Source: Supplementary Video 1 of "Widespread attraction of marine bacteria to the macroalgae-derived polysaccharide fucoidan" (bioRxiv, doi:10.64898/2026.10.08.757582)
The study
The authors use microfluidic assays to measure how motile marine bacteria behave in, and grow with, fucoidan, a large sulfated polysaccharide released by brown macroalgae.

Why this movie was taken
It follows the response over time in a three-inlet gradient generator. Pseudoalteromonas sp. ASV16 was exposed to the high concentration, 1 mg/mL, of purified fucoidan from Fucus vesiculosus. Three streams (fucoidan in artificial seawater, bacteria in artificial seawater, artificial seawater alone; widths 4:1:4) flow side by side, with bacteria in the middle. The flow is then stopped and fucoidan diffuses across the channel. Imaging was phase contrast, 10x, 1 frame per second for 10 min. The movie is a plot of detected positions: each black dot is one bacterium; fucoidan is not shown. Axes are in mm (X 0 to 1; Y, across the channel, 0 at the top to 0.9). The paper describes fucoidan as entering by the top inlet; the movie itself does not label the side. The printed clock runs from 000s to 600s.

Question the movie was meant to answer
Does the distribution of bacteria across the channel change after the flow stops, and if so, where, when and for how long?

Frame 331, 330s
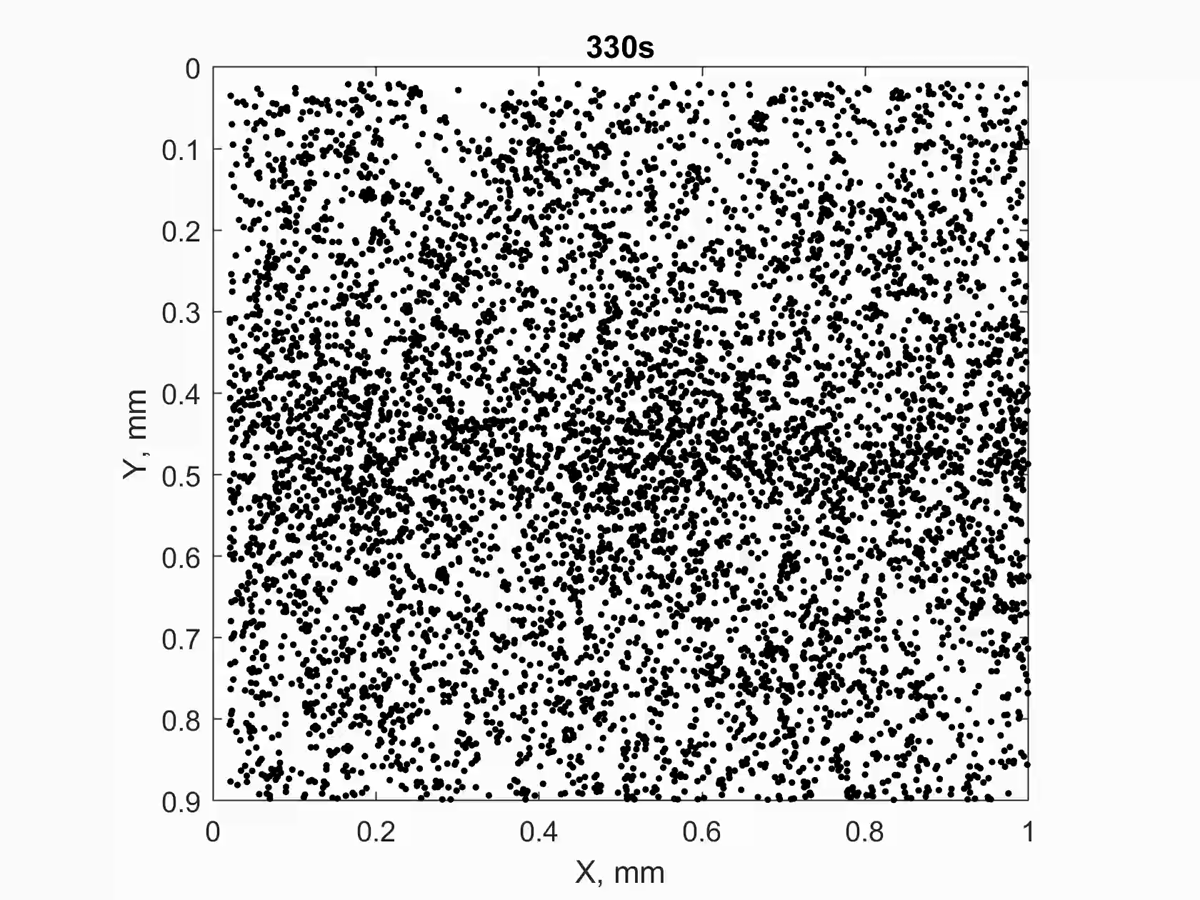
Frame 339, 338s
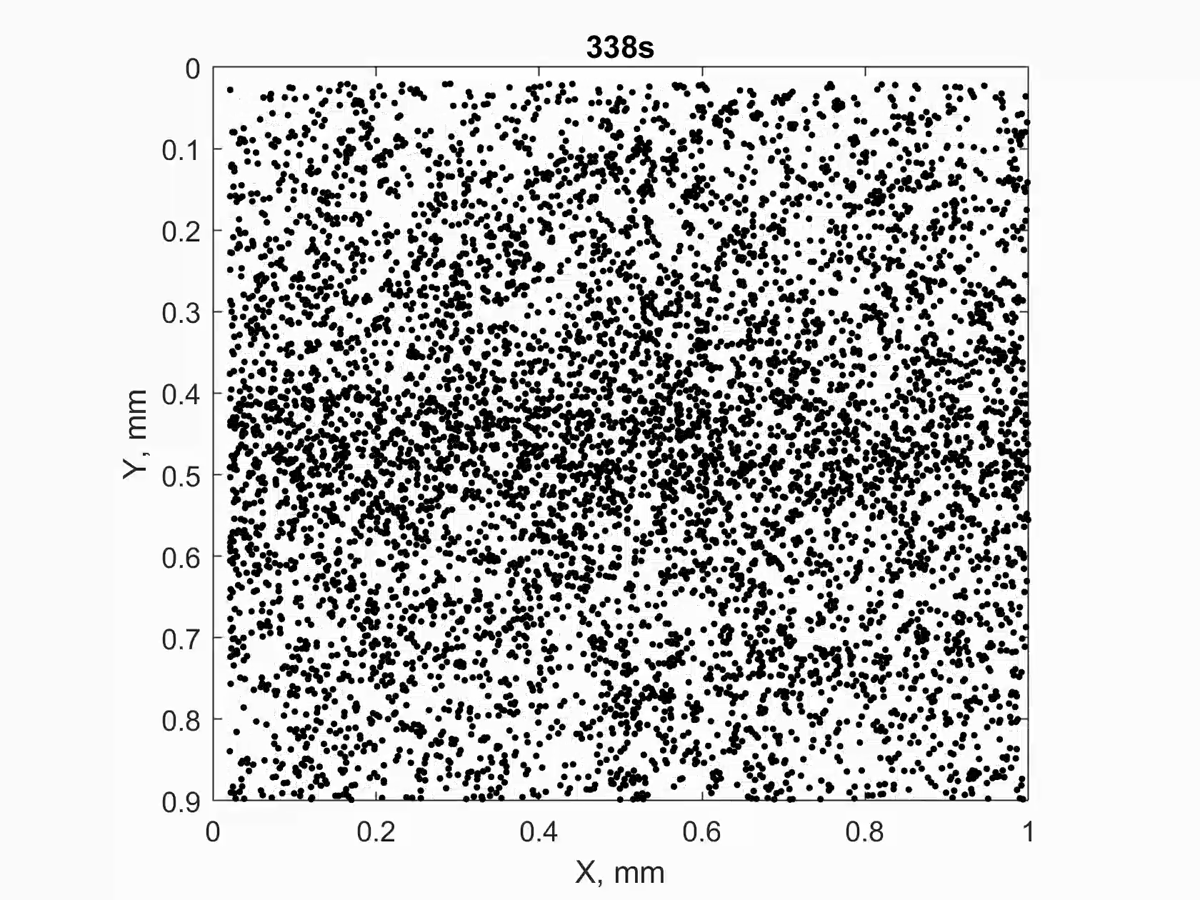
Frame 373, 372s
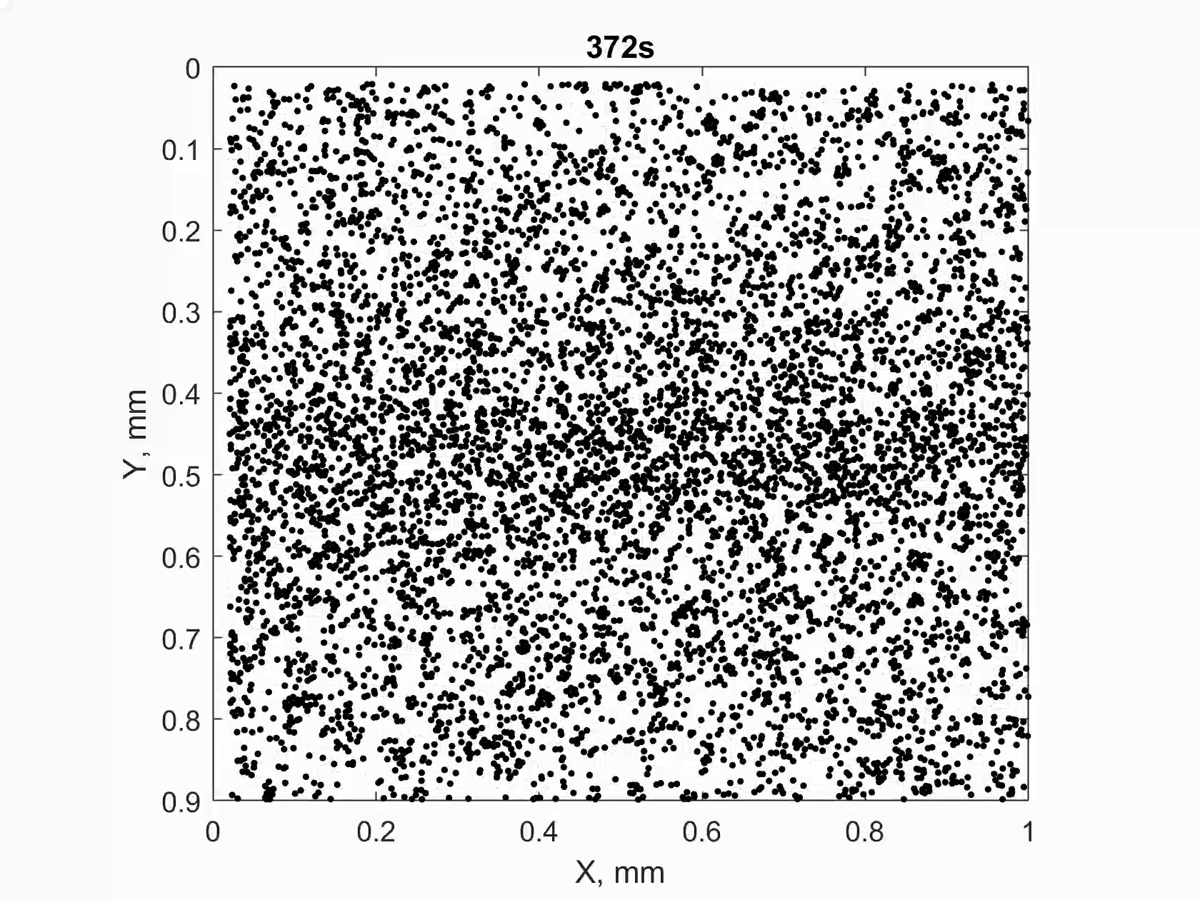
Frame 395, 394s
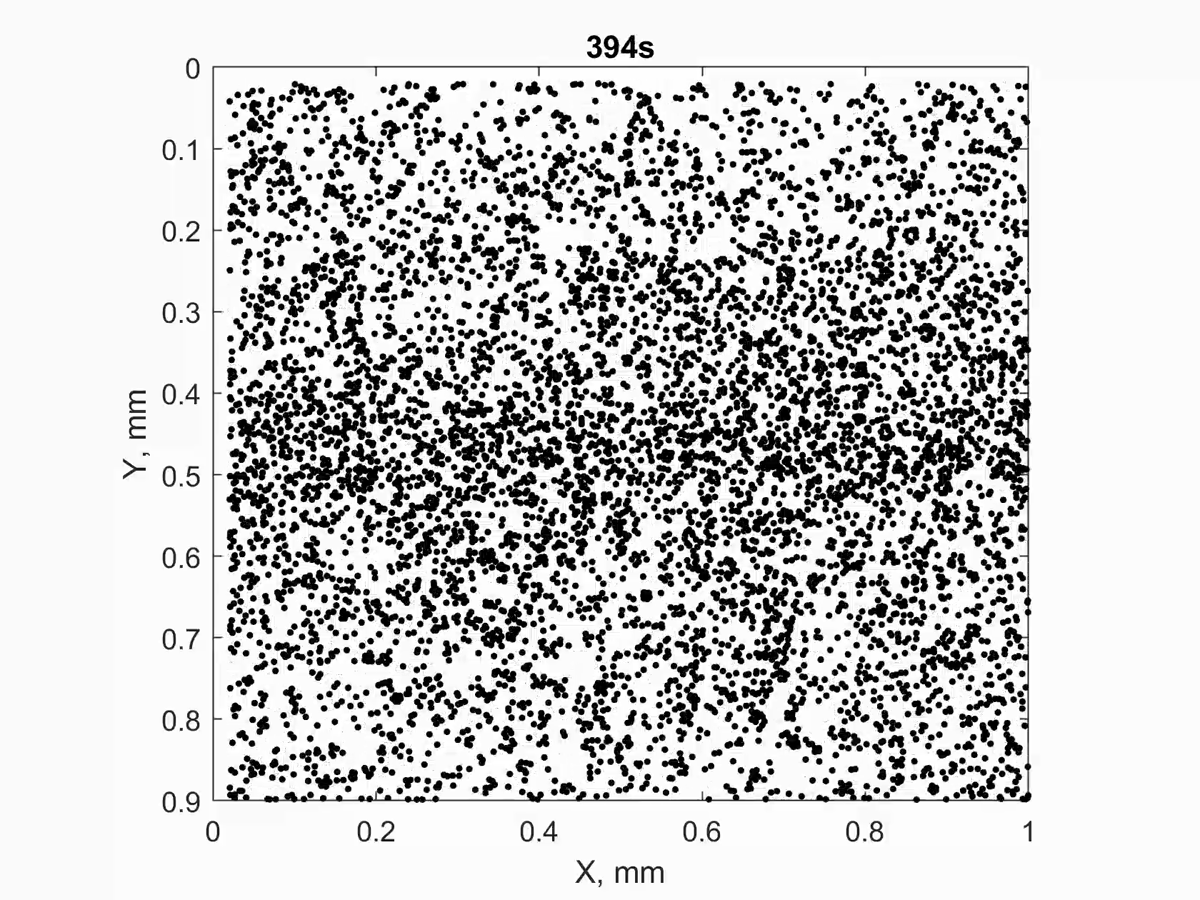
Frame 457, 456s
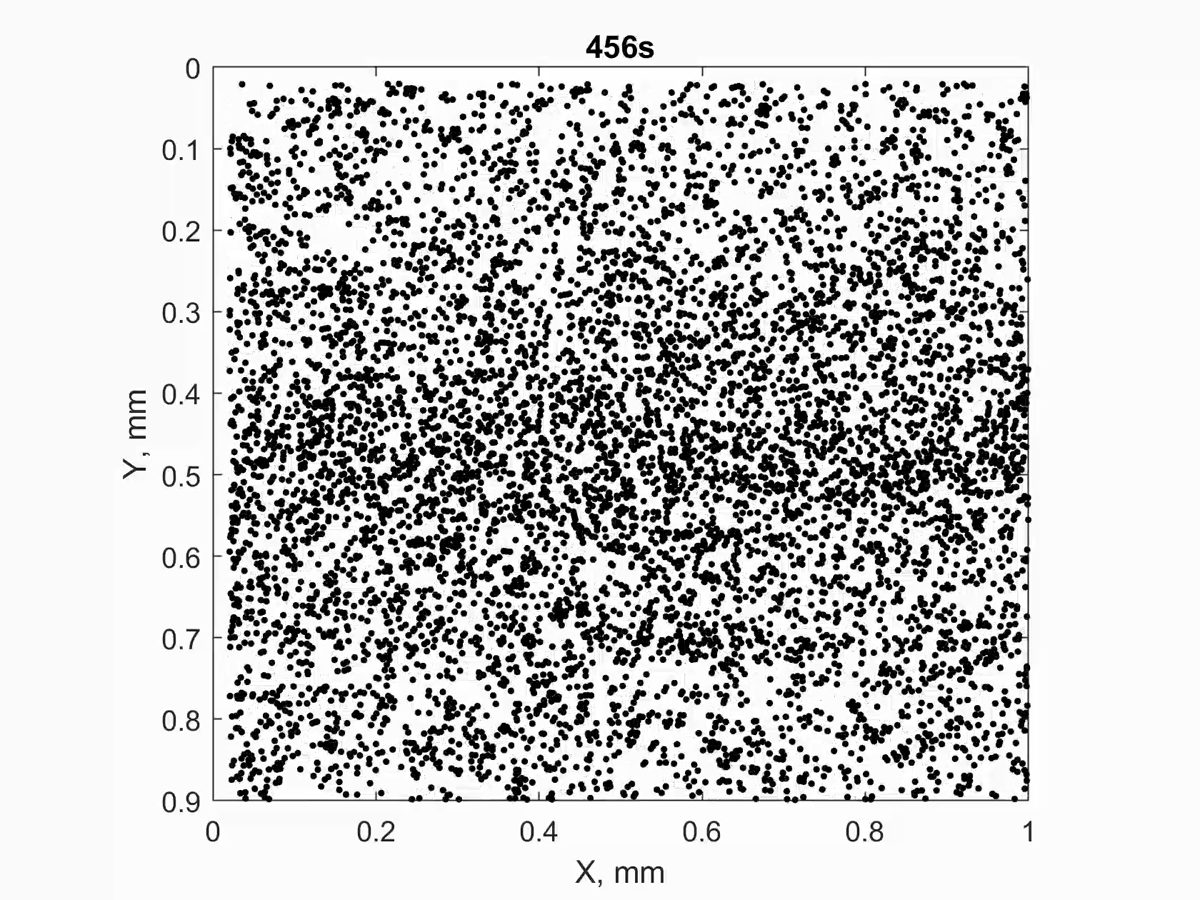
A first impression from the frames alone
A second, symmetric accumulation builds around mid-channel after the attraction has ended. Seen: the shoulders fill from about 300 s while the core holds its density, so the excess is roughly twice as wide at 600 s as at 88 s. Cells holding one spot for 40 s become about 40% more numerous after about 360 s. Known: undirected swimming at uniform speed should flatten shoulders. Inference: cells may be stopping or sticking near mid-channel, for example where the polymer front has spread, or swimmers may be drawn weakly to compounds leaking from the core. Cells could also be entering the focal layer. The cause is not shown.

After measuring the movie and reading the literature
Central bacterial band widens after attraction ends
After the brief response to the seaweed sugar, the bacterial band in mid-channel slowly widens on both sides in both recordings with Fucus fucoidan, strong and 1000-fold weaker, so this is probably spreading plus a rising cell count rather than a second attraction, though the cause was not tested.

The tests that would settle the cause could not be run: there is no fucoidan-free movie, no killed-cell stream, no second depth, and the decoded frames are too far apart to follow swimmers. What follows separates what is seen from what is inferred.

Seen: the flanks of the central band do fill. In the main movie detections rise about 16% after 300 s, in all 8 strips along the channel and all 7 zones across it: flanks 21-27%, edges 11-15%, core 7%. At equal totals the flanks gain and the core loses. The equivalent width of the excess grows 1.28-fold after 300 s and 1.5-fold from 75 s, not two-fold, and widening starts before 300 s.

Cells holding a spot for 40 s do become about half as many again, but by a similar factor in 9 of 9 bands. That meets one half of the first reader's refuting condition; the other half, depth, cannot be seen in a plot of positions.

Two-flank filling appears in 2 of 4 full-length gradient movies: the main one and Video 2, with fucoidan 1000 times more dilute and the first response reversed. Widening after 300 s appears in 3 of 4; Video 4 is flat. Videos 4 and 5 match the L. hyperborea curves for 1 and 0.1 mg/mL in Fig. S7; this assignment is inferred. A cause tied to the polymer front is poorly supported.

Inferred: the ordinary account is that slow cells delivered in the central stream spread outward while more cells are detected. Slow cells in the core fall in 3 of 4 movies. Against this, slow cells do not increase in the main movie's upper flank, one of two estimators shows little increase in the lower flank, and Video 5's core is roughly level. I hold this account at about 55%.

One item is left over, in 1 of 4 movies. In Video 2 the symmetric mode grows by a quarter after end-to-end relaxation, which passive mixing should not do. A 4% rise in total would just cover it if all were central. Weak gathering or slowing near the core remains possible, at about 12-15%.

The paper plots only a top-against-bottom index, blind to a symmetric excess (Fig. 3C), and describes an almost uniform distribution by 180 s. The main movie and Video 2 keep a central band at 1.7-2.7 times edge density to 600 s. That mismatch in wording is the most useful outcome. The nearest paper opened, PMC10700628, recognises non-motile cells but does not describe this pattern in the passages found.

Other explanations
A. Local stopping or sticking where the polymer has spread, about 6%. For: 40-s stationary cells rise about half. Against: similar factor in 9 of 9 bands; also rises at 0.001 mg/mL (334 to 450); in Videos 4 and 5 few flank cells hold a spot (at most about 60 per mm2) and they do not increase.
B. Swimmers weakly drawn to, or slowing near, the core, about 15%. For: Video 2, where the symmetric mode grows after end-to-end relaxation, the bottom edge falls 3.5% and flanks rise 8-9%; main upper flank gains cells that are not slow. Against: in the main movie nothing is lost elsewhere. Videos 4 and 5 do not help: their central-mode growth occurs while wall-gathered swimmers are still relaxing, which alone would produce it.
C. Gathering at a preferred fucoidan level, about 4%. For: paper reports both signs and a gradient still present at 600 s (Fig. 3D). Against: same place at a 1000-fold lower concentration.
D. Detection or focus effect alone, about 15%. For: total up about 16%, even in X; all zones rise. Against: flanks rise more than edges and core; the sparse Video 5, without crowding, also widens.
E. Residual flow or other, about 5%. Core peak shifts are at most about 2.5 um over 10-40 s in the main movie, too small for the widening; fading drift could still inflate the late count of stationary cells.

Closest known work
Opened: PMC10700628 only (keyword passages). Same: marine bacteria and algal polysaccharide chemotaxis; classes cells below 12 um/s as non-motile, so mixed motility is recognised. Different: the keywords found no central band in a three-stream channel and no late widening.
Abstracts only, not opened: PMC2857857, non-motile and non-chemotactic mutants give false zones in plug assays: same lesson, other assay. PMC7960630, speed varying with concentration gives drift to lower concentration: a possible mechanism for B or C. PMC6478840, clonal cells differ in chemotactic sensitivity. PMC12137127, some marine isolates lose motility within hours of starvation: longer time scale.
Spreading of slow cells from a narrow start is established knowledge. Left as new: only the description of a persistent, widening band in these movies that beta does not register.

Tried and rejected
Picking dots with a 4.3-px disc undercounted badly; replaced by coverage after calibrating dot area. Core-plus-hump curve fits hit their bounds; not used for numbers. Repeated frames: none in the main movie. Residual flow: small in main and Video 2 (output cut off for Videos 4 and 5). Pair counts for Videos 4 and 5 were not completed in a check (file missing); a simpler version was run in a check. The integral estimator at 40 s is noisy in the core (574 to 3,078), so the zero-shift estimator is quoted. Withdrawn on checking: that slow cells in the core fall in all four movies, and that late growth of the central mode in Videos 4 and 5 supports active gathering.

